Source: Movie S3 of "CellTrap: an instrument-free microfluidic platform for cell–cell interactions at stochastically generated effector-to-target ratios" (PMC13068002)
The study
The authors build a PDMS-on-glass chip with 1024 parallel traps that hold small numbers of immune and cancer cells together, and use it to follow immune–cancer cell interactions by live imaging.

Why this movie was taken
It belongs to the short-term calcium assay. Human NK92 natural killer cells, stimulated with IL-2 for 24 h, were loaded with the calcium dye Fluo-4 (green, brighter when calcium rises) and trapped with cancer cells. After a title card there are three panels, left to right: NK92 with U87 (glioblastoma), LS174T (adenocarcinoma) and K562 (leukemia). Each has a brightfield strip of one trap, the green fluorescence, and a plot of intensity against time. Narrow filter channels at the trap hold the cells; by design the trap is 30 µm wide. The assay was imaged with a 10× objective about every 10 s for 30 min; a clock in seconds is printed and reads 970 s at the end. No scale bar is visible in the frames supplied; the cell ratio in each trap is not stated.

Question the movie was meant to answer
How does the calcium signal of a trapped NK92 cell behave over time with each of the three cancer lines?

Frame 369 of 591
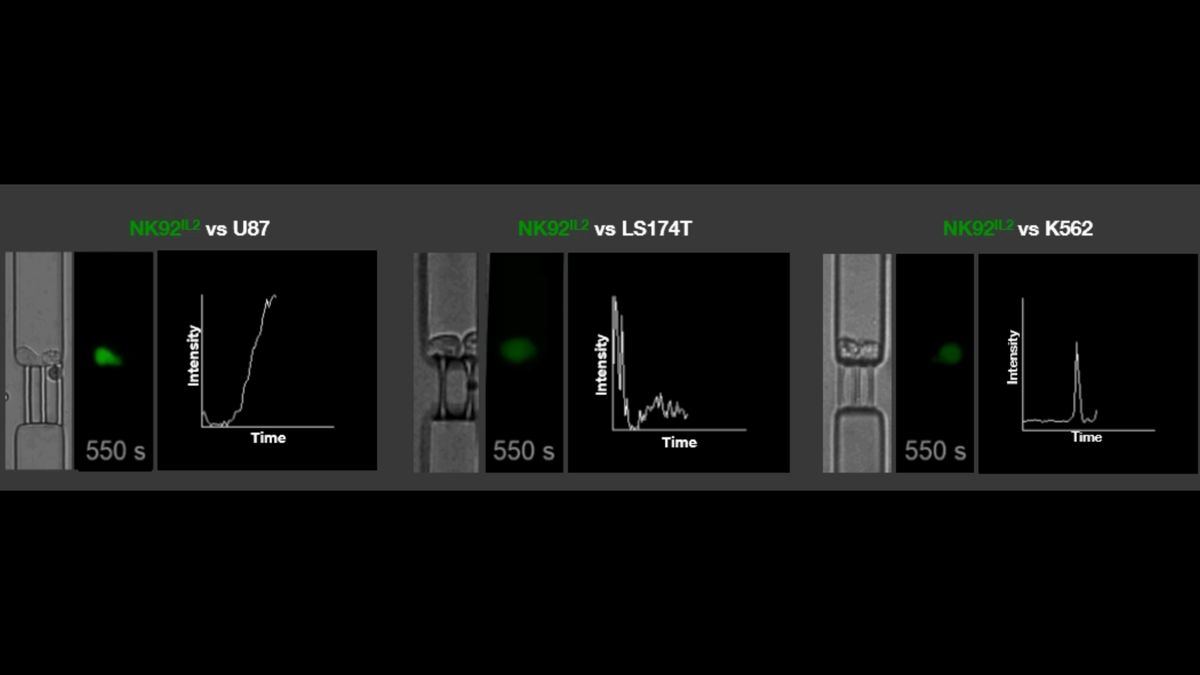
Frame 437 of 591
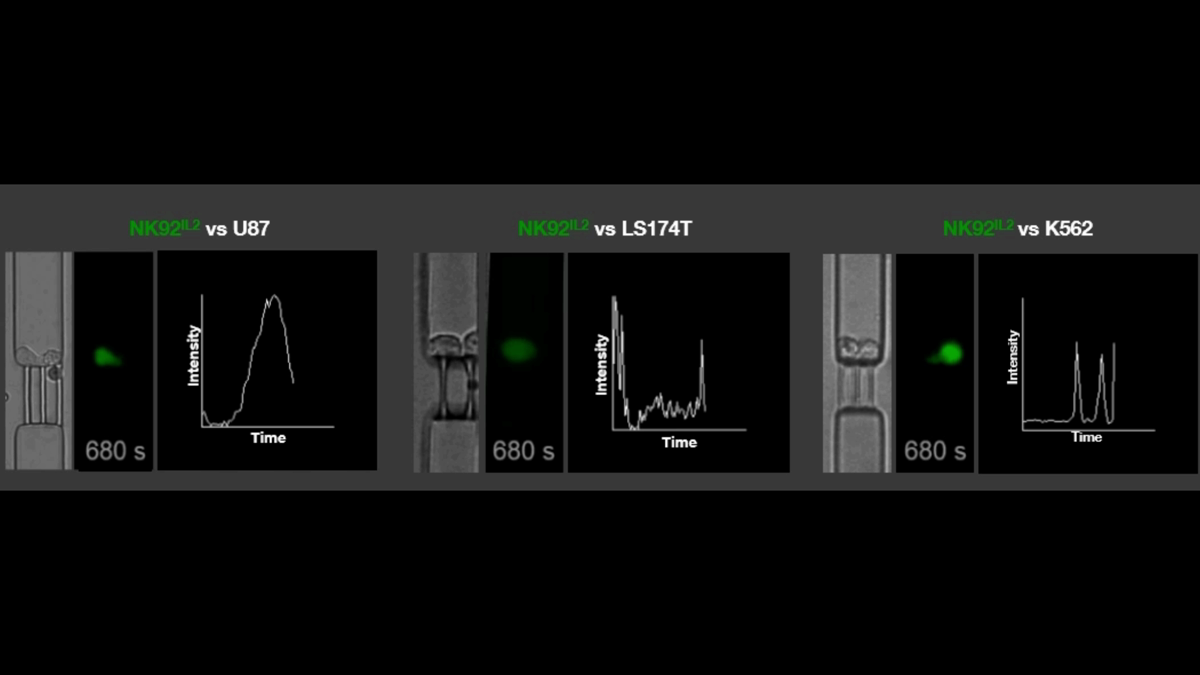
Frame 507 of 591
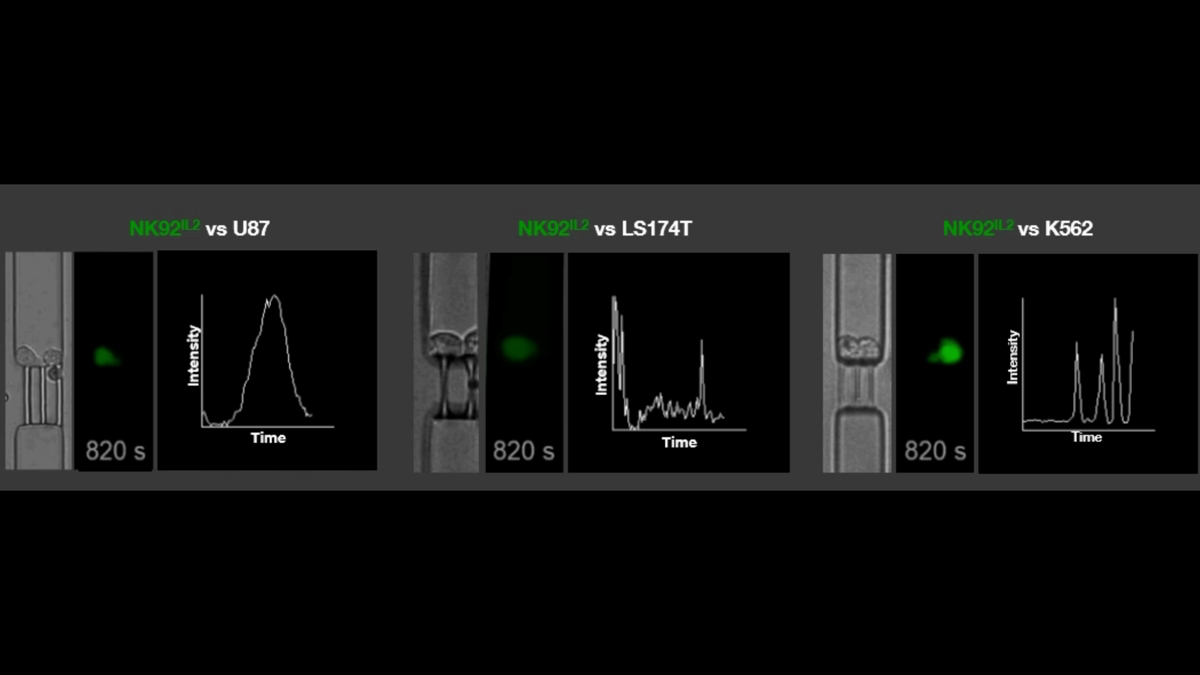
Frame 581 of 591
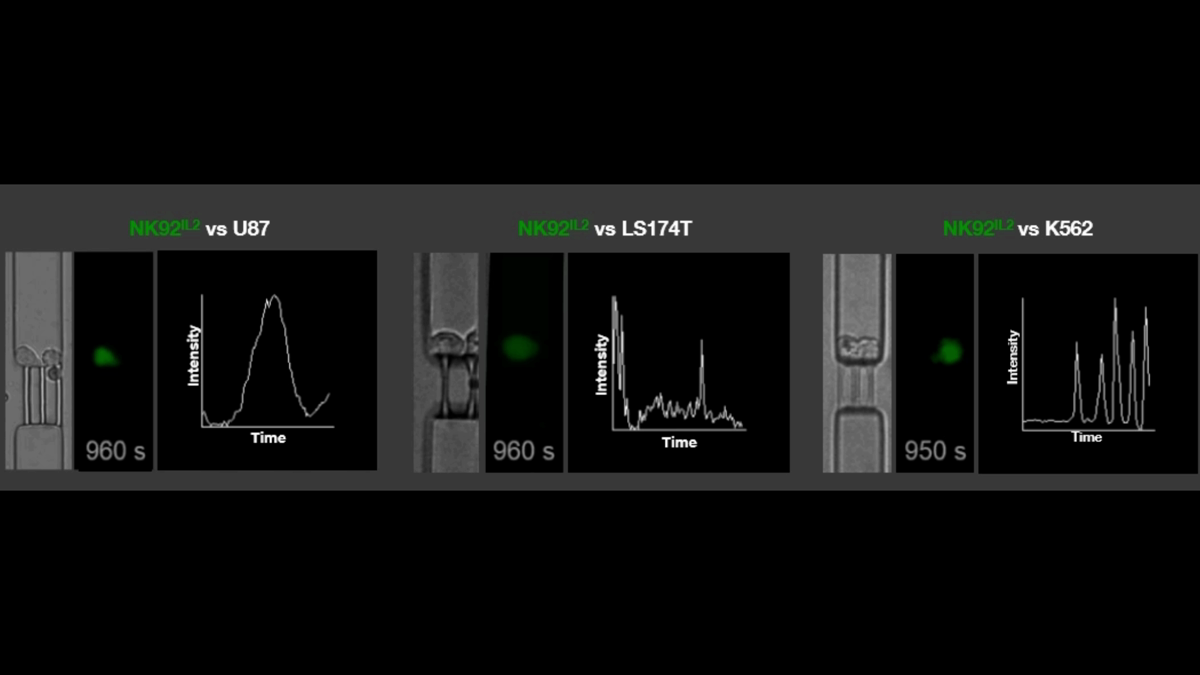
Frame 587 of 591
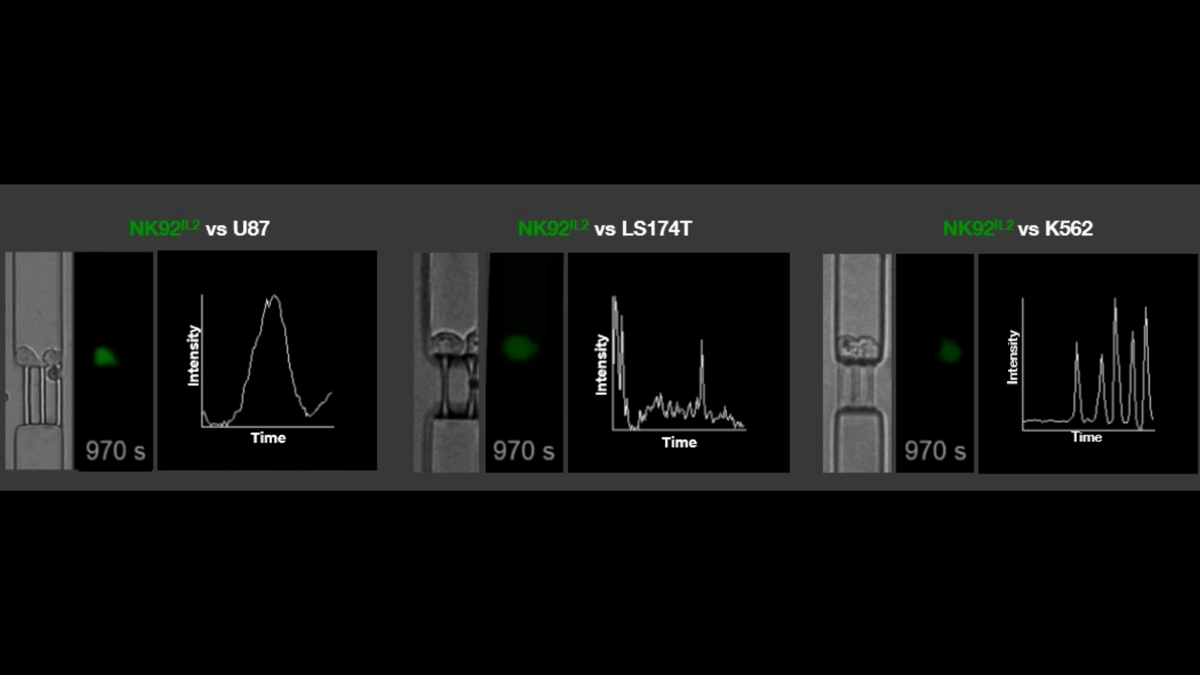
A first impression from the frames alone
U87 target begins blebbing or ruffling as its NK92 partner's calcium reaches plateau, and continues after that calcium falls. Frames: the target is a smooth dome until about 520 s. From about 530 s it is knobbly and restless, then it rounds up, and the agitation outlasts the NK92 wave that returns near its start by 780-820 s. Established: granule release needs calcium, and NK killing often shows target blebbing before lysis. Inference: a sublytic or slow lytic hit, perhaps with membrane repair, delivered around the plateau. Against it: this is one pair, the outline stays intact to 970 s, and U87 cells without NK cells can also look knobbly in this chip.

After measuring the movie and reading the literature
Trapped glioma cell abruptly becomes restless beside killer cell
In one of one filmed pair, a smooth tumour cell held against a killer cell became restless within about 10-20 seconds, near the peak of the killer cell's calcium, and stayed so after that calcium fell; whether the killer cell caused it is untested, because the same tumour line can look knobbly without any killer cell.

Untested first: nothing in these movies can show that the NK cell caused the change. There is one U87 pair, no U87-only trap at this frame rate, and no membrane, granule or target-calcium readout.

What is seen, in 1 of 1 U87 pair: two cells sit on the filter. Fluo-4 overlays the left, tapering cell, so the right one is the target. For almost nine minutes the target is smooth and still. Between 520 and 540 s it becomes granular and restless and stays so to the end. After registration on the pillars, its 10-s image change jumps from 1.3 to 6.5, crossing threshold at 530 s. The NK cell, pillars and nearby debris show no such jump. This is cell behaviour, not drift or focus.

NK calcium starts rising near 300 s, is at plateau from 510 to 580 s, falls to 18% of its amplitude by 810 s and then partly rises again. Motion onset is thus on the plateau and outlasts the fall. Two measurements narrow the first reader's account. Outline roughness is not raised on the plateau (0.21 pixels at 530-600 s, against up to 0.25 before); it climbs to 0.5 and then 0.9 as calcium falls. The top edge does not rise consistently, so rounding rests on the eye alone.

For an NK hit: calcium rise minutes before damage is the expected order, and a 230 s lag resembles the roughly 200 s from actin clearance to perforin release in CTLs. Survivable perforin damage is known, and NK attack is known to make targets bleb.

Against it: NK-free U87 in Movie S2 are rough, with clear protrusions plainest in 2 of 4 traps, for up to 12.5 h while keeping GFP. The 5 NK-free S1 traps look irregular or spread rather than blebbing, so this control is mixed, and neither was filmed fast enough to show a switch. The two other targets here, LS174T and K562, show no switch though their NK cells spiked (noisier traps). The U87 outline is still intact 440 s later. A random onset would hit the plateau about 8% of the time, a window chosen afterwards (inference).

I lean to spontaneous surface activity (about 50%) over an NK hit (about 38%). The paper plots NK calcium only and ran killing as a separate assay; Fig. 4 and Fig. S7 show no target morphology over this window. The nearest opened paper is PMC8323222. What is left as new is a coincidence in time in one pair. Scoring the authors' 29 U87 traps would test it.

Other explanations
(a) NK-delivered sublytic or early lytic hit, about 38%. For: contact; calcium rises first; lag about 230 s, similar to 202 ± 46 s from actin clearance to perforin release in CTLs, said to agree with the effector-calcium-to-pore interval; calcium falls about a minute after onset. Against: n = 1; no dye, granule or target-calcium readout; no swelling or lysis in the next 440 s; outline roughness rises only after 600 s; NK-free cells can look similar. (b) Contact-triggered cytoskeletal response without pores (pull by the NK tail, adhesion), about 9%: nothing here separates it. (c) Drift, focus or compression, about 1%: pillar, debris and neighbour controls in the same frames stay flat. (d) Swapped identity, about 2%: only NK cells were loaded with Fluo-4, but the labelled cell is the larger in projection and the right cell has a very faint fading green patch.

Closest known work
Nearest opened: PMC8323222 (opened, passages): primary NK on epithelial targets; target death scored by blebbing then lysis; PI entry 1-1.5 min after target actin change; MCF7 with strongly blebbing membranes. Same: NK-target blebbing, and baseline bleb activity as a property of the target; differs: other lines, no NK calcium trace in the passages read. PMC9813862 (opened): CTL actin clearance to perforin release 202 s; same minutes-scale lag; differs: CTL on coated glass, perforin measured, no target cell in that assay. PMC8410835 (opened): CTL perforin events seen as transient target calcium, mostly survived; differs: CTL, target calcium. PMC8785960 (opened): sublytic perforin causes target calcium flux; differs: added perforin. Abstracts only: PMC4807848, PMC8012622 and PMC8181408. Left as new: only the joint timing, in one pair, of an NK92 calcium plateau and onset of U87 surface motion.

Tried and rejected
Static texture variance in the target barely changed; frame-to-frame motion and edge roughness were used instead. Edge roughness disagreed with motion on timing (rises after 600 s) and is reported. Faint green over the target: fades in compression steps, no rise at onset, too weak to count. LS174T and K562 target motion: no switch; residual jitter on pillars is nearly as large as target motion (0.15-0.28), so a small switch would be missed, but one as large as U87's (0.12 to 0.5-0.6) would show. Outline roughness was not measured in S1 or S2 controls: a thresholded GFP overlay covers the edge; those are judged by eye. First crop missed the cells; the first S3 side-panel crop missed the targets. Searches found no direct match for NK calcium with U87 blebbing.

